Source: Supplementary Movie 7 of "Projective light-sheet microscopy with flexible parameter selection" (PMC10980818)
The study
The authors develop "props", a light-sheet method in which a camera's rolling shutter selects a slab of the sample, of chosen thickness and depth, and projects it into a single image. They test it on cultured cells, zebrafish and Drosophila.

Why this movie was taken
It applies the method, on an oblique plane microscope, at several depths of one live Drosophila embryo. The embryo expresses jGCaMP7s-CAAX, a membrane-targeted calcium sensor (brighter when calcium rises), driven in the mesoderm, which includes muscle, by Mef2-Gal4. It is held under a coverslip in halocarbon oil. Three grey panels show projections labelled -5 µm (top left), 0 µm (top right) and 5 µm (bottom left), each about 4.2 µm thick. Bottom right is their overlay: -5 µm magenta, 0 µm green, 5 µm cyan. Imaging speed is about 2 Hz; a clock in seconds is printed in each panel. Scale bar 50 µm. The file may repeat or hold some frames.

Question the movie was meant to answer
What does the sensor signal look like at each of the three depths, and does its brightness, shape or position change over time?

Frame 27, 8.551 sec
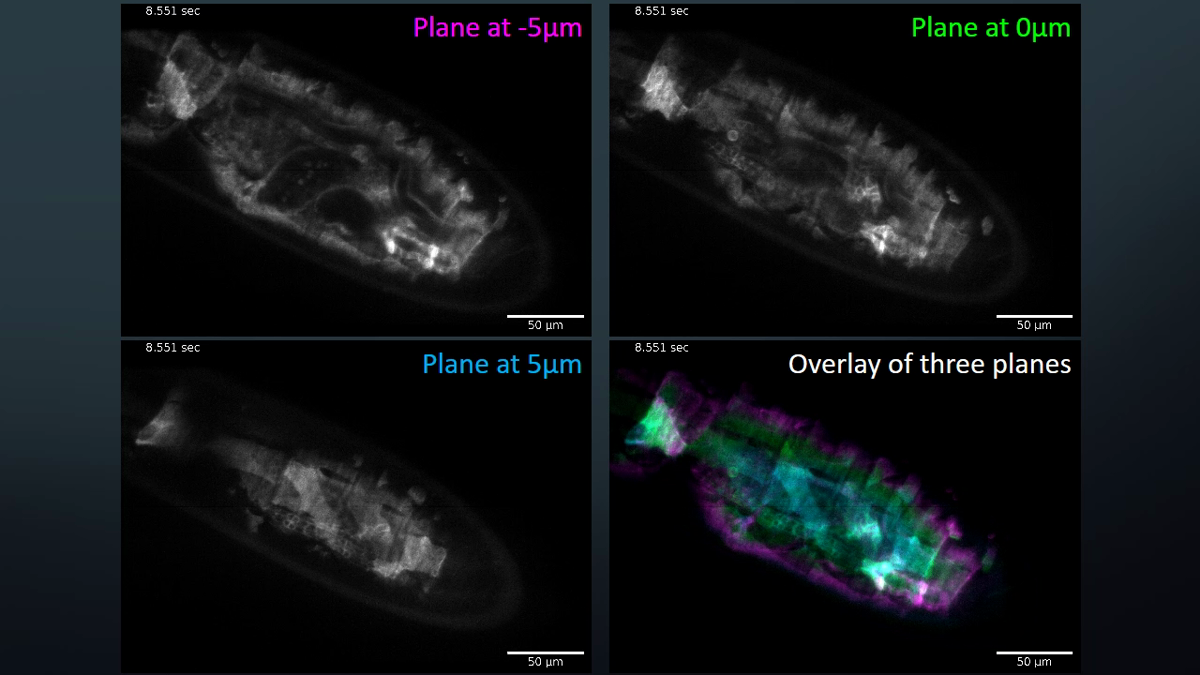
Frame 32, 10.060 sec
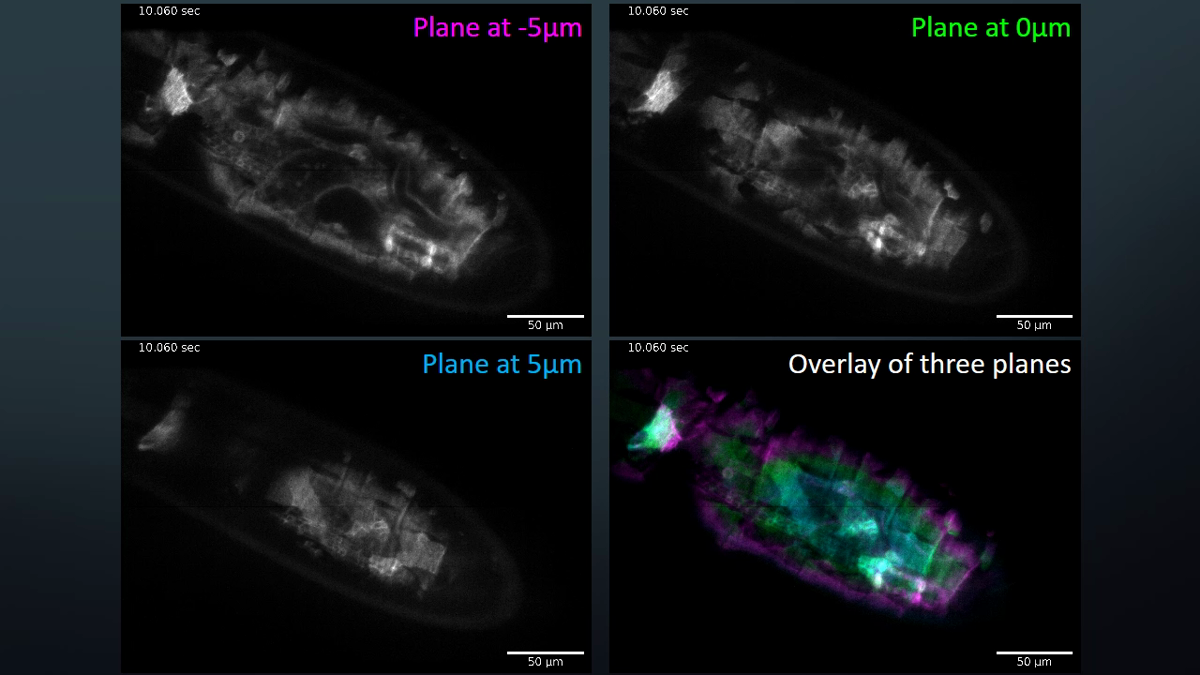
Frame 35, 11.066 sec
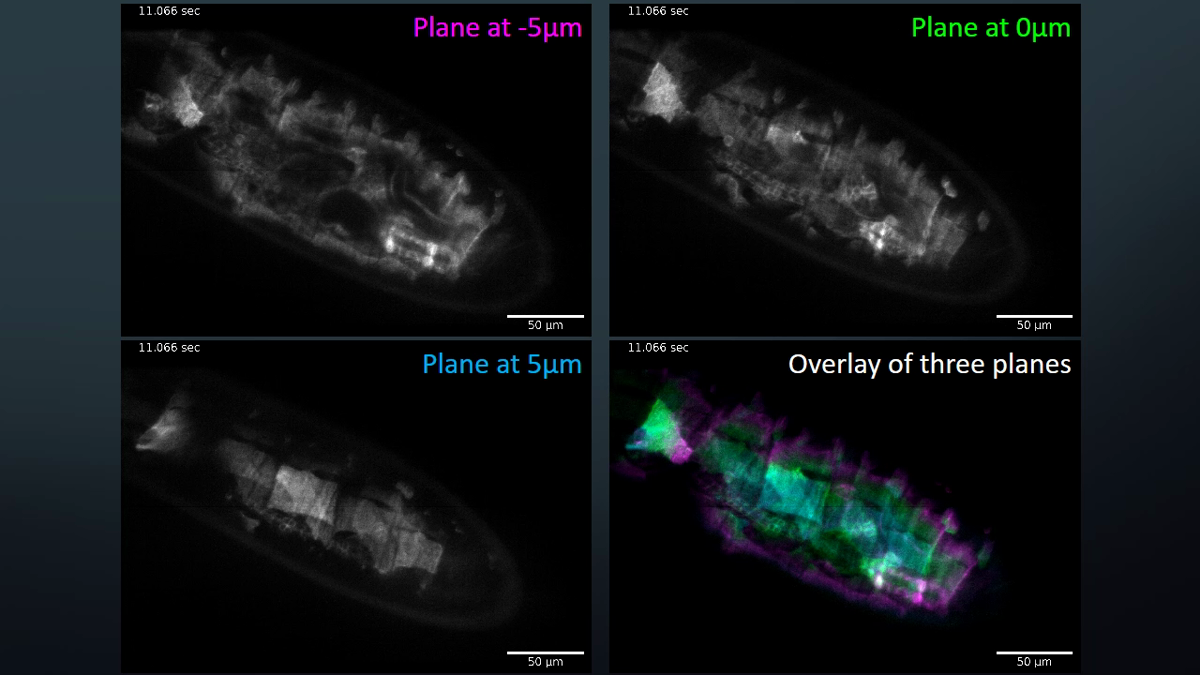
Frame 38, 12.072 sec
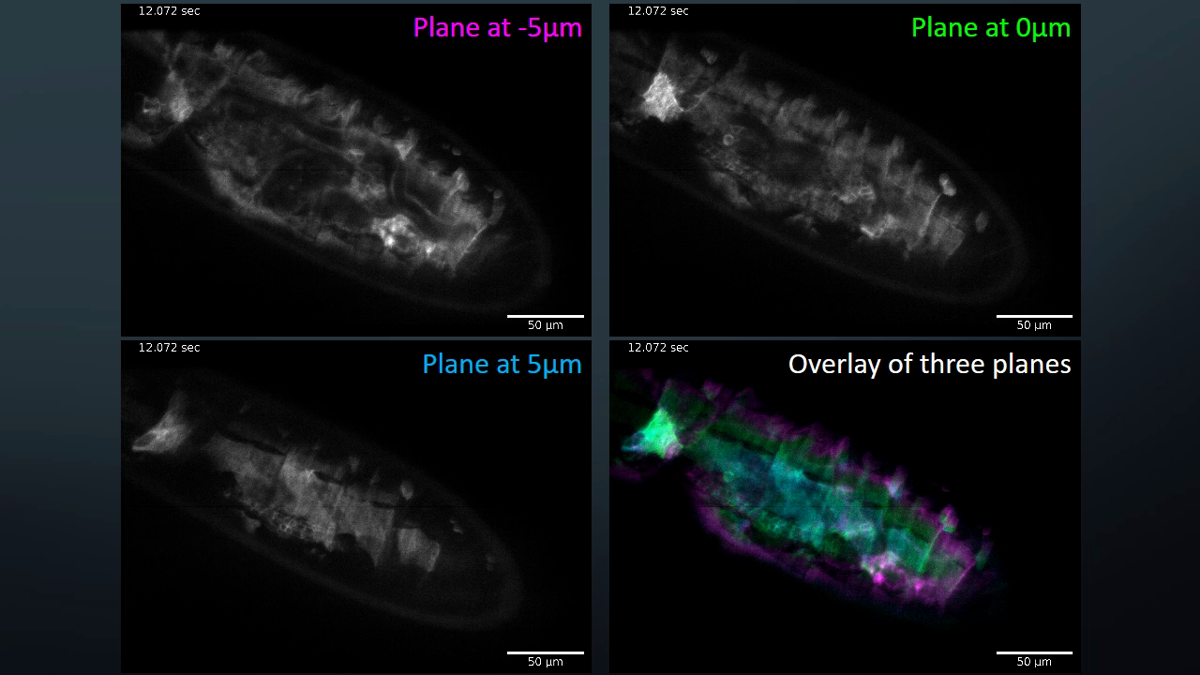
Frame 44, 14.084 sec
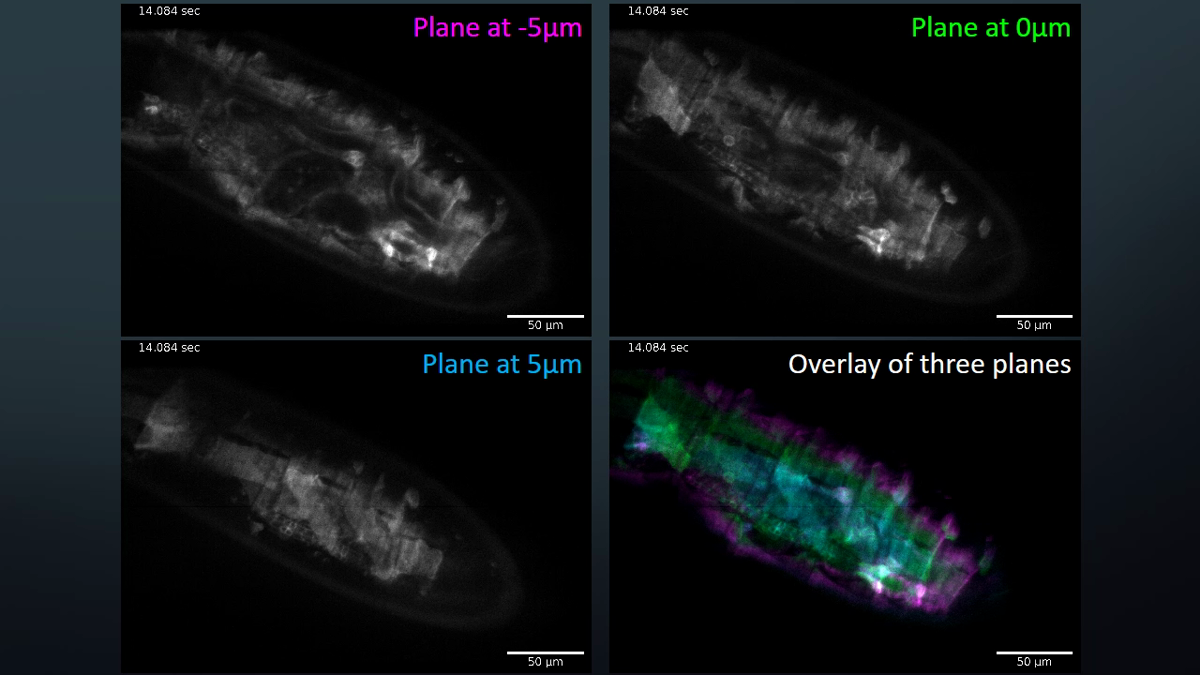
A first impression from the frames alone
A travelling body-wall crease is accompanied by a clear calcium rise in only one block. Seen: the low point of the wall steps from the gap to the near border of the first block, then its far border, then beside the end block between about 9 and 13 s. The lengthwise fibres of the first block flare at 11.1 s, but the middle muscle barely brightens. Known: late embryos show partial peristaltic waves as the motor circuit matures. Inference: the folding may be driven by muscle outside the slabs, or a fluid pulse may pass beneath mostly relaxed muscle. A mechanical wave with little visible calcium would be unexpected for simple peristalsis.

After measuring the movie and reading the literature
Travelling body-wall fold with little visible muscle calcium
In one nearly mature fly embryo, an inward fold moved across about three body segments in about four seconds while the visible muscles beside it showed only small calcium changes, most likely because this was an ordinary immature crawling wave whose driving muscles lay partly outside the thin imaged layers.

First, what could not be tested: these files have no simultaneous whole-volume calcium, no calcium-insensitive marker and no silenced motor neurons. The cause of the fold is therefore inferred. The evidence is one wave in Movie 7, plus two similar folds in Movie 6, probably of the same embryo.

Late fly embryos rehearse crawling before hatching, first with uncoordinated bursts, then with partial and slow waves (PMC3631234). The finding claims that a fold travelled along the body wall while only one muscle block clearly raised calcium.

The fold is real. The shallow slab loses most of its signal over segment A at 9.05-10.56 s, then at the B/C border at 11.57 s and the C/D border at 12.58 s, and recovers by 13.58 s. As A leaves the shallow slab it brightens in the deeper ones, so the wall sinks. The egg rim stays within half a pixel laterally, while muscle borders slide about 8.5 µm left and return. The fold dwells, then hops between borders.

The calcium claim must be narrowed. Summed over the slabs, B rises about 20%. D does not rise, and C stays at or below its earlier level. However, C had been declining and turns upward by about 14% as the fold passes. The left block was active from 5.5 to about 12.6 s, and lateral C flares about 3 s later. B also flickers often: 23% of windows of equal length hold a peak as prominent. Thus 'no large rise in the dorsal parts of C and D' is supported; 'only one block' is not.

Movie 6 gives a mixed picture. Before one of its two travelling folds a lateral muscle nearly doubles its signal while dorsal B changes little; before the other, dorsal B flares and the lateral muscle is flat. Across eight dips at that border, only one follows a strong lateral rise, so no single hidden driver is established.

The best reading is still an ordinary, irregular partial wave, sampled incompletely by three thin slabs. Its pace of 0.5-1 s per segment is close to that of slow embryonic waves, and in larvae different muscle groups act at different times (PMC6572865). A passive pulse is possible but less likely. The source text, Fig. 3 and readable supplements do not describe the fold; reviewer comments could not be read. I judge this a modest new example of known behaviour.

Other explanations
1. Passive mechanical wave or fluid pulse pushed over mostly relaxed segments (about 15%). FOR: no large dorsal rise in C or D; wall slides left and returns; the fold dwells beside a contracted block. AGAINST: C turns upward by about 14% during passage; in 1 of 2 Movie 6 folds a muscle at the same level flares first. Untested: pressure was not measured.
2. Local drive present but under-read because of 2 Hz sampling, depth shifts and falling baselines (about 13%). FOR: D partly leaves the slabs (sum 0.82); C's rise is visible only after allowing for its decline. AGAINST: other transients of B and D last seconds and are plain.
3. Focus or sample shift (<2%). AGAINST: lateral rim movement ≤0.5 px; dips are local, sequential and reciprocal between slabs. An axial stage shift was not tested with the rim, but cannot give a sequence of local dips.
Side question, not exclusive: B's flare may be its usual flicker or wall geometry. FOR: 23% of equal windows hold as prominent a peak. AGAINST: the three-slab sum rises about 20%, and only 6% of 1 s windows hold one.
A specific form of the main reading, transverse muscles acting after longitudinal ones as in larvae (PMC6572865), is untested.

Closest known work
Nearest: PMC3631234 (opened, passages), embryonic bursts, then partial waves, then slow ~10 s complete waves. Same: kind of movement and approximate pace. Left as new: seeing the wall fold in depth in one embryo, with only small dorsal muscle calcium changes.
PMC6572865 (opened, passages): larval longitudinal muscles contract first, transverse later. Differs: larvae, no fold depth.
PMC8134441 (opened, passages): segmental contraction and relaxation in larval backward waves. Differs: stage and readout.
PMC9199175 (opened, passages): passive elasticity and viscosity of larvae. Differs: no embryo.
PMC13615696 (not opened, search opening): muscle calcium in larval rolling.
PMC9669763 (opened): no match for the words searched.

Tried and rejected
Movie 6's full-depth panel as a simultaneous whole-volume readout: its events do not match the slab panel in time, so rejected. Rim-peak tracking hit the window edge; rim matching in the 0 panel failed its injected-shift control. A ring-shaped cell as depth marker looked suggestive by eye, but the box measurement was not decisive. A constant-speed wave: rejected, the dip dwells then hops. A general rule that lateral flares precede folds: not supported, 1 of 8 dips at that border. My first statement that C does not rise was narrowed after a check. Literature searches found no embryonic muscle-calcium study of wall folds; open papers only.

